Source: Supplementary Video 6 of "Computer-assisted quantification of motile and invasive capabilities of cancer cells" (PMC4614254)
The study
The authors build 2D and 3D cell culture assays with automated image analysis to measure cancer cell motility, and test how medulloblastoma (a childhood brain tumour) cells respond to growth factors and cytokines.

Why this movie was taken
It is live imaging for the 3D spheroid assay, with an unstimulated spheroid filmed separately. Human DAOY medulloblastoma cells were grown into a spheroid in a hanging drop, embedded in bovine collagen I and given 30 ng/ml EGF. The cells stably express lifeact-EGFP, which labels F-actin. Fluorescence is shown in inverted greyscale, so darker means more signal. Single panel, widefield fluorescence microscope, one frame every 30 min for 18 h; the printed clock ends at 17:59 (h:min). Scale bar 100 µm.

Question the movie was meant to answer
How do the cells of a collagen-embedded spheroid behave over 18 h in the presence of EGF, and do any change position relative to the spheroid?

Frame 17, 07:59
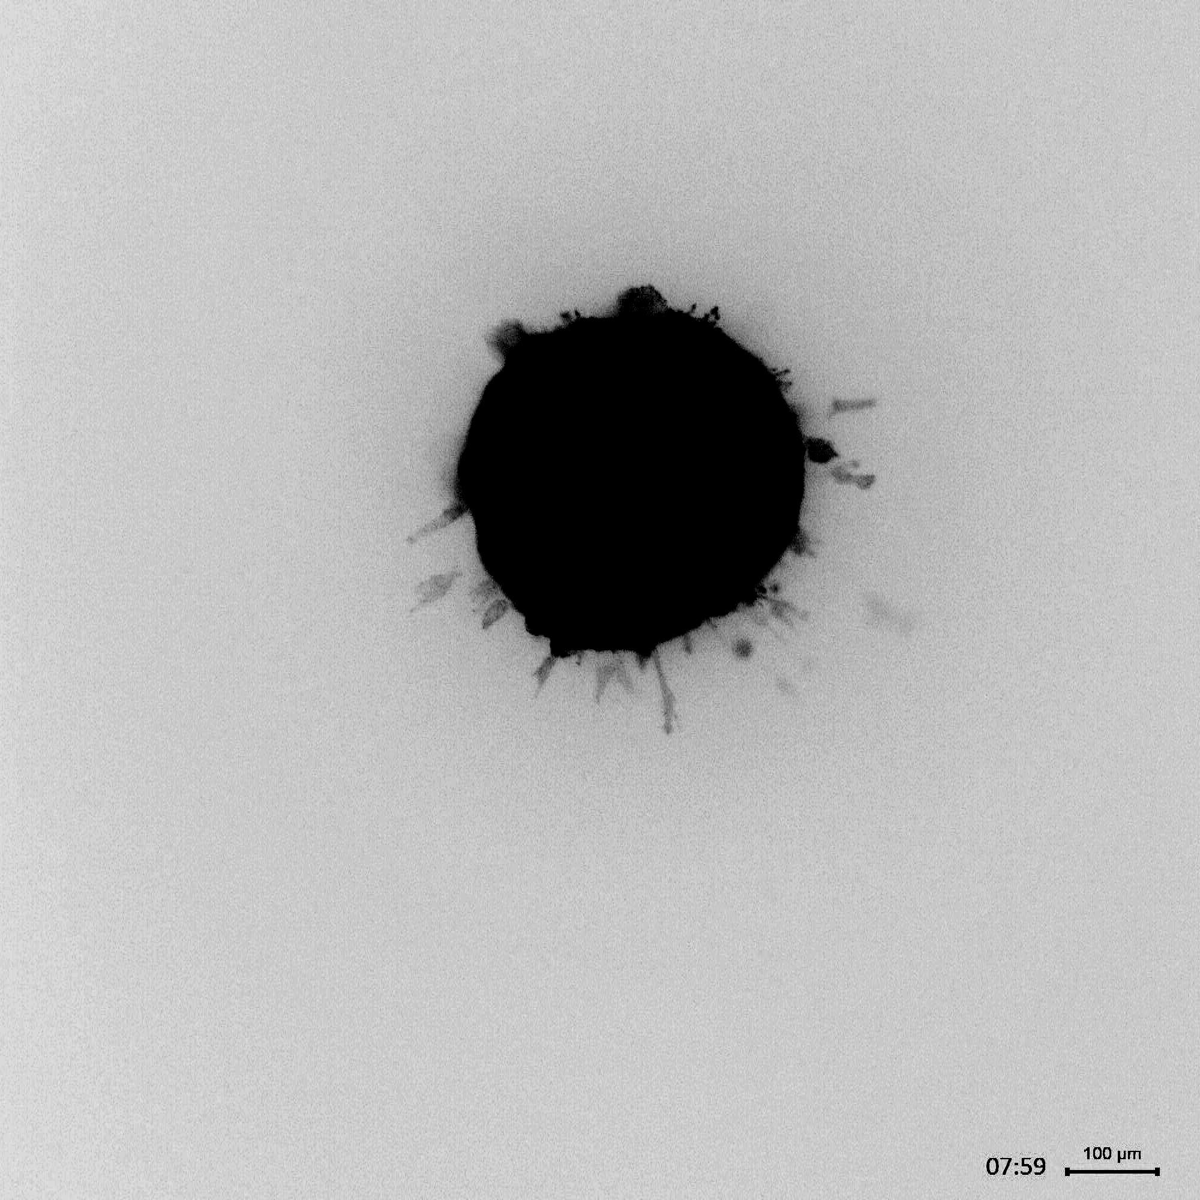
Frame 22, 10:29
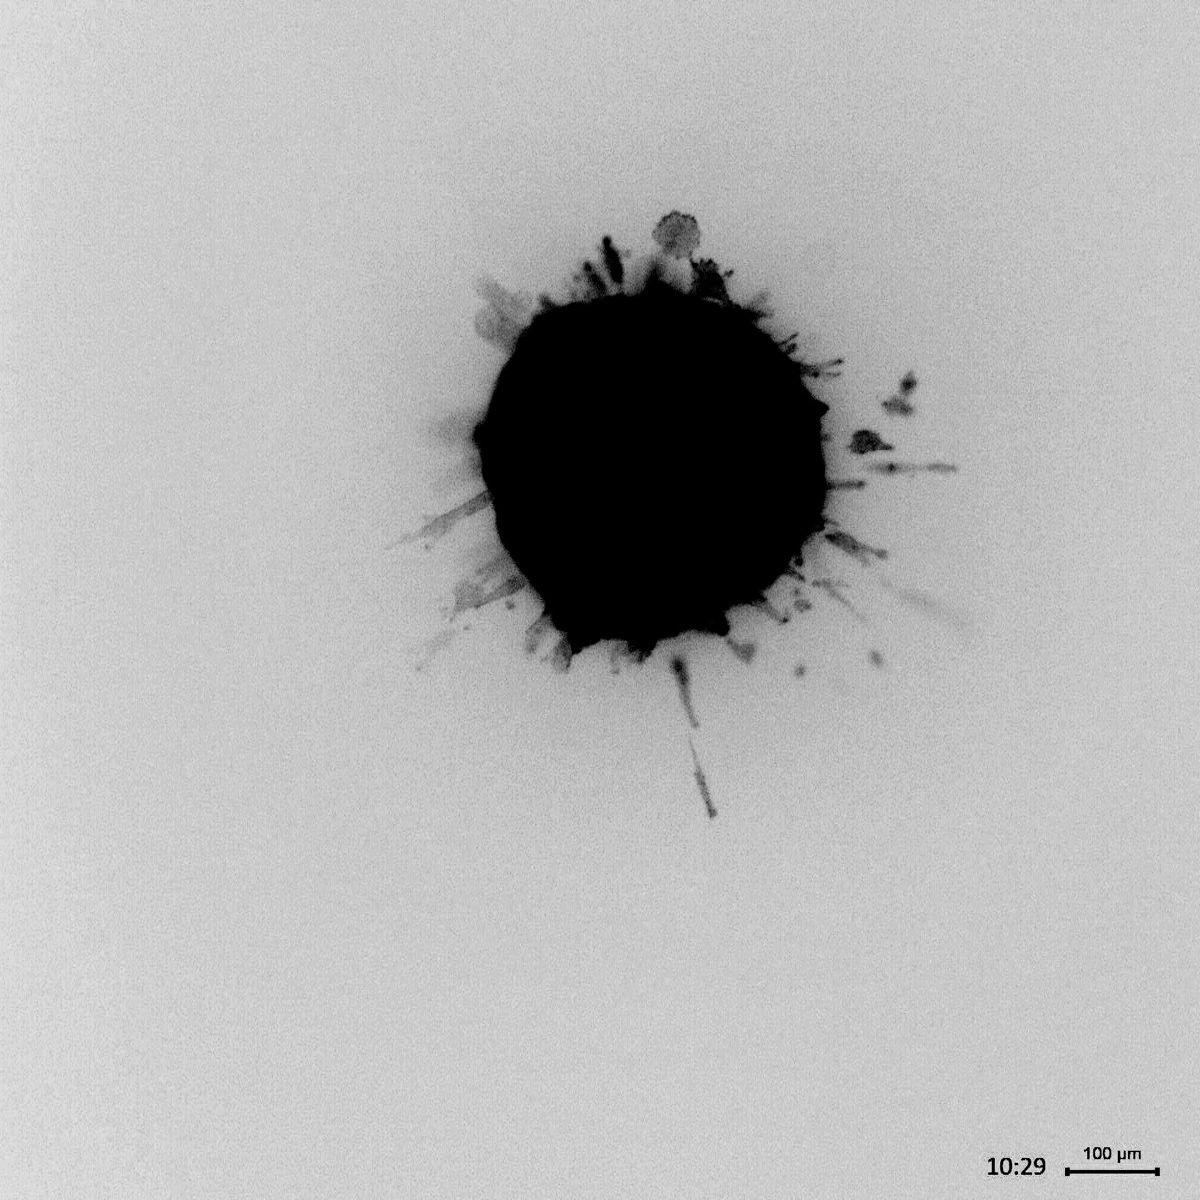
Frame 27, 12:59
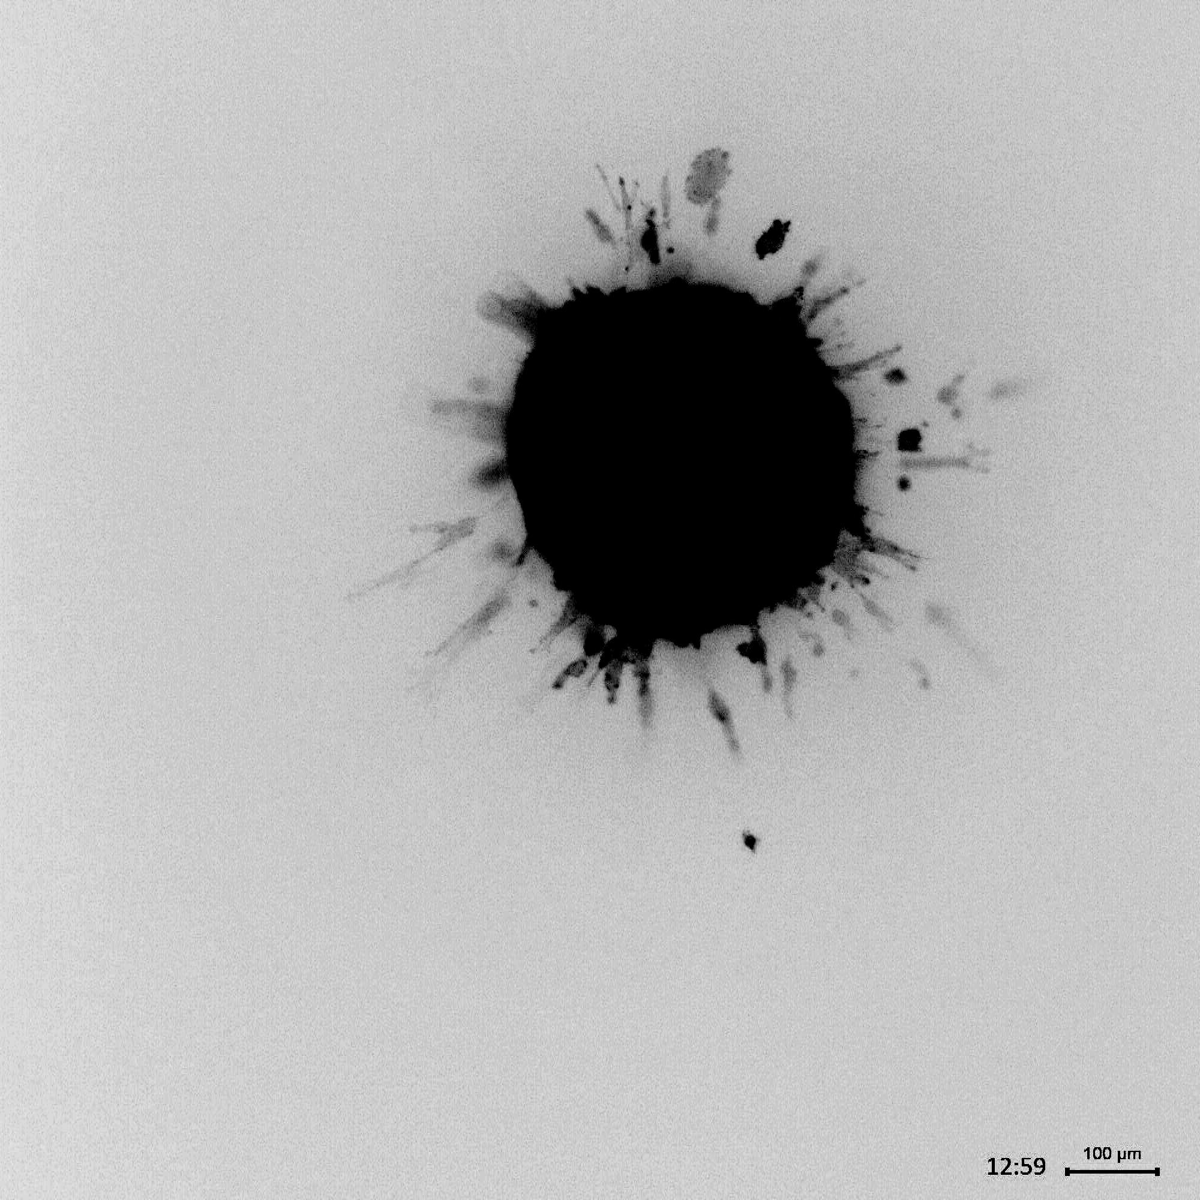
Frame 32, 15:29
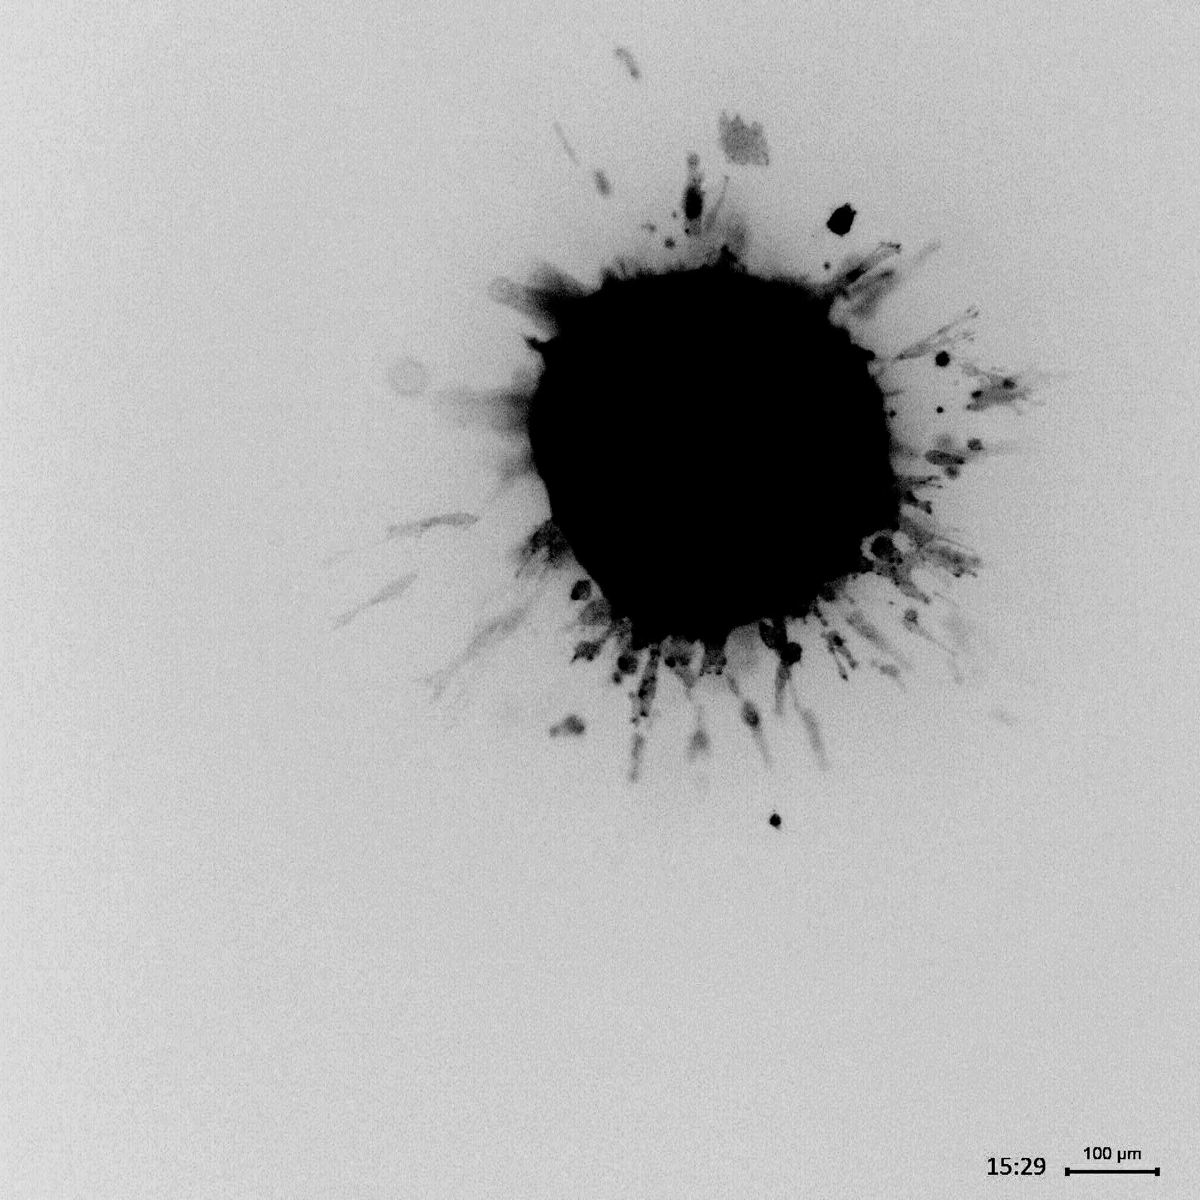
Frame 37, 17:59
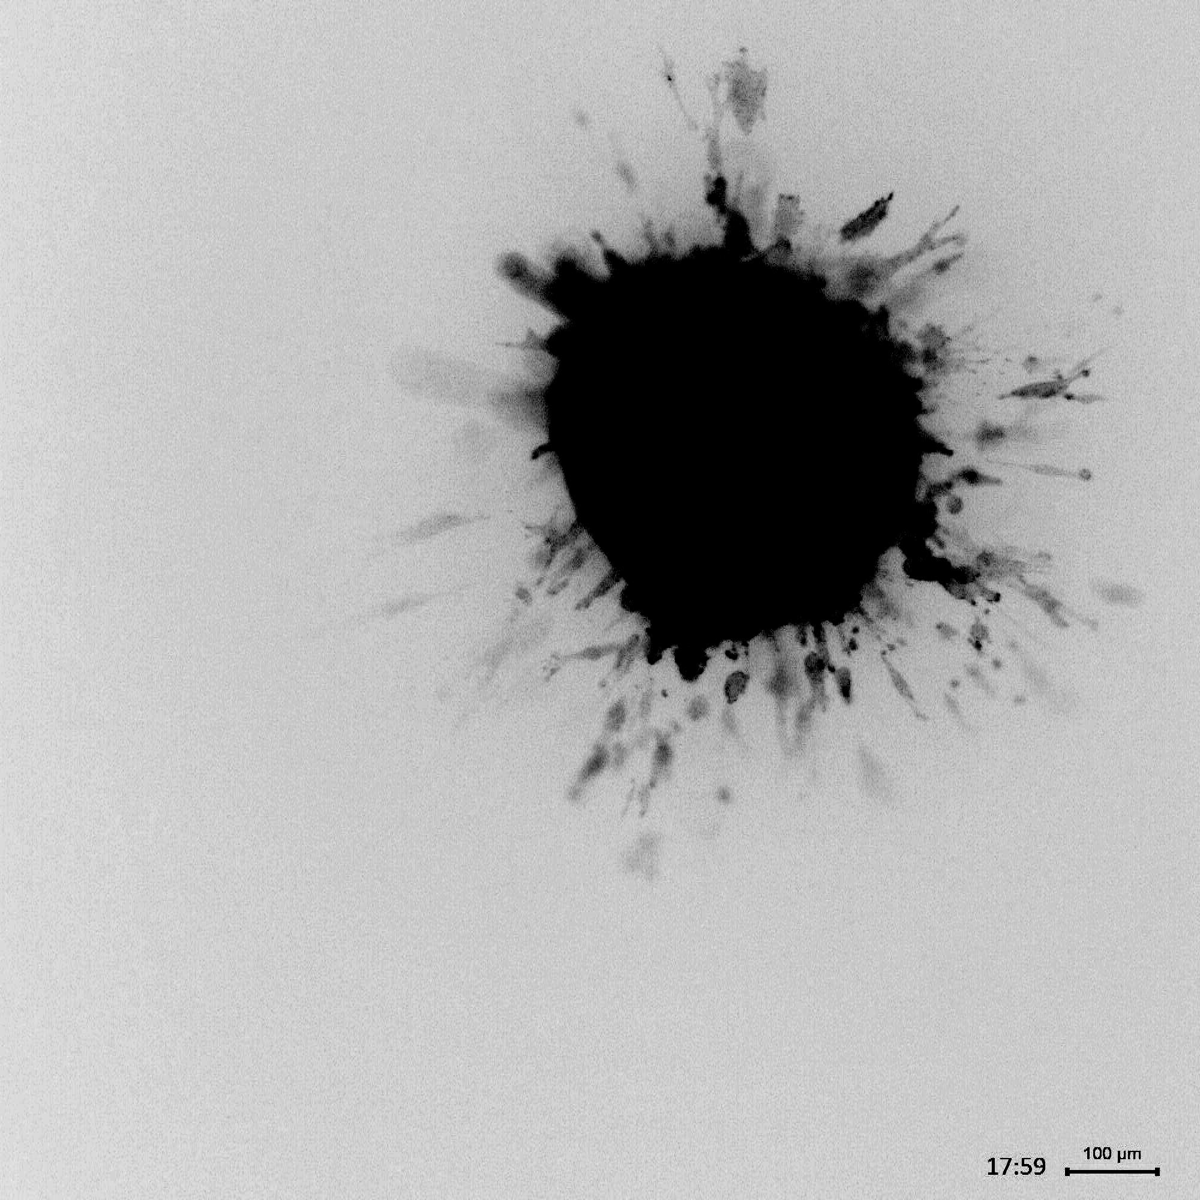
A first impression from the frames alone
A stalled, rounded body is carried back toward the spheroid, possibly reporting collagen being pulled inward. Seen: from 11:59 to 16:29 the condensed body shares the spheroid's general drift but also moves closer to it, by roughly 20 µm on a rough reading of the sheets, with no visible protrusion. Known: contractile cells and spheroids pull collagen fibres inward. Inference: if the cell is inert, it acts as an accidental bead in the gel and its return could report long-range matrix contraction. Outward speeds measured against the spheroid would then underestimate movement through the collagen. The changing spheroid outline makes its centre uncertain.

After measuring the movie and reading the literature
Stranded cell drifts back toward tumour ball
One cell that left a tumour ball, rounded up and stopped came about 25 micrometres back toward it, and in a second, untreated movie two pieces of apparently passive debris drew in from opposite sides, so the collagen around these balls is probably being pulled inward.

The test that would decide this was not available: collagen was not imaged in these movies, and there are no beads, no contractility inhibitor and no cell-free gel. What follows is movement that was seen and a cause that is inferred.

In the EGF movie a cell leads out of the lower edge of the spheroid, condenses into a dark ball around 12 h and stops. That one ball (1 of 1) then comes back. Its distance to the spheroid centre falls by 22-24 px, about 25 µm, in 4.5 h with nine of nine outlines; 15-17 µm of this comes after it is compact. Its bearing is stable, so the motion is radial. The size is uncertain because the spheroid grows unevenly: against single edges it ranges from about 5 to 33 px. The ball vanishes between 16:29 and 16:59, which fits a dead cell breaking up, but death was not stained.

The better evidence is in the untreated movie. Two textured objects above and below that spheroid (2 of 2) move toward it from opposite sides. The gap between them shrinks by 60 px in 16 h, and each approaches the centre by about 30 px, again for nine outlines. The burned-in label stays fixed. Stage drift or rotation cannot do this, and the spheroid image grows, so it is not a change of magnification. Cells contracting the collagen is the simplest reading, and it does not need EGF. Settling of the gel without cell force is not excluded.

Some measurements do not help this reading. In the same frames the stranded body moves about twice as fast as the control objects, so a local pull by the cell behind it may contribute. Other compact blobs show no consistent direction: 5 of 7 inward in the EGF movie and 5 of 9 in the control, as expected if many are motile cells. The four microbead movies could not be measured.

The paper plots spheroid invasion as end-point distance from the centre and mentions local collagen tethering and degradation around bead-derived cells; inward gel movement was not found in what was read. Inward collagen flow around other tumour spheroids is well documented, including the remark that the cells' reference frame moves inward (also). What remains new is only a likely further example, in DAOY cells, in two movies.

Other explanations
1. Local pull by the follower cell in the shared track: about 15% as main cause, likely as a contributor. For: its tip points at the body and a faint line may join them near frame 30; the body outpaces the control objects. Against: the control objects move without such a cell.
2. Outline growth or centre error alone: about 10%. For: against the top edge the body approaches only about 5 px. Against: stable for nine outlines and the inscribed circle; the control separation needs no outline.
3. The body crawls or retracts: about 8%. For: irregular outline early, condensation in frames 25-26. Against: still approaching when smoothly round in frames 33-34, then vanishes.
4. Gel settling or compaction without cell force: about 15% for the control. For: no cell-free gel was filmed and the objects sharpen with time, so they also move in depth. Against: motion is from both sides toward the spheroid and the lower object speeds up late.
5. Stage drift or rotation: excluded in the control by the shrinking separation; the stable bearing argues against it in the main movie.

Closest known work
Nearest: PMC4896628 (opened by passages). CT26 spheroids in collagen I pull collagen inward from about 3 h, checked with embedded beads, and the text says the cells' reference system, the gel, moves inward. Same: inward flow and the reference-frame point. Left as new here: only the cell type (DAOY, with and without EGF) and a stranded rounded cell as a possible marker.
PMC7192581 (opened by passages): glioblastoma spheroids and breast tumoroids; radial inward bead displacement converted to contractility.
PMC11069407 (opened by passages): glioblastoma spheroids; far-field collagen contracts before invasion, attributed to surface tension.
PMC11078555 (not opened, abstract opening): contraction and escape in breast spheroids.
Searches for DAOY spheroid contraction and for carried dead cells or underestimated distance showed no direct match.

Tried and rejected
Compact blobs as extra markers: 5 of 7 inward in the main movie and 5 of 9 in the control, with outward moves up to 25 and 42 px; not clean markers because many are motile. Two right-hand bodies were checked by eye: one is lost after frame 29, the other first travels outward. Distance between bodies as a drift-free test failed for the same reason. Microbead movies: tracks jump with stage and focus. First segmentation printed nothing.

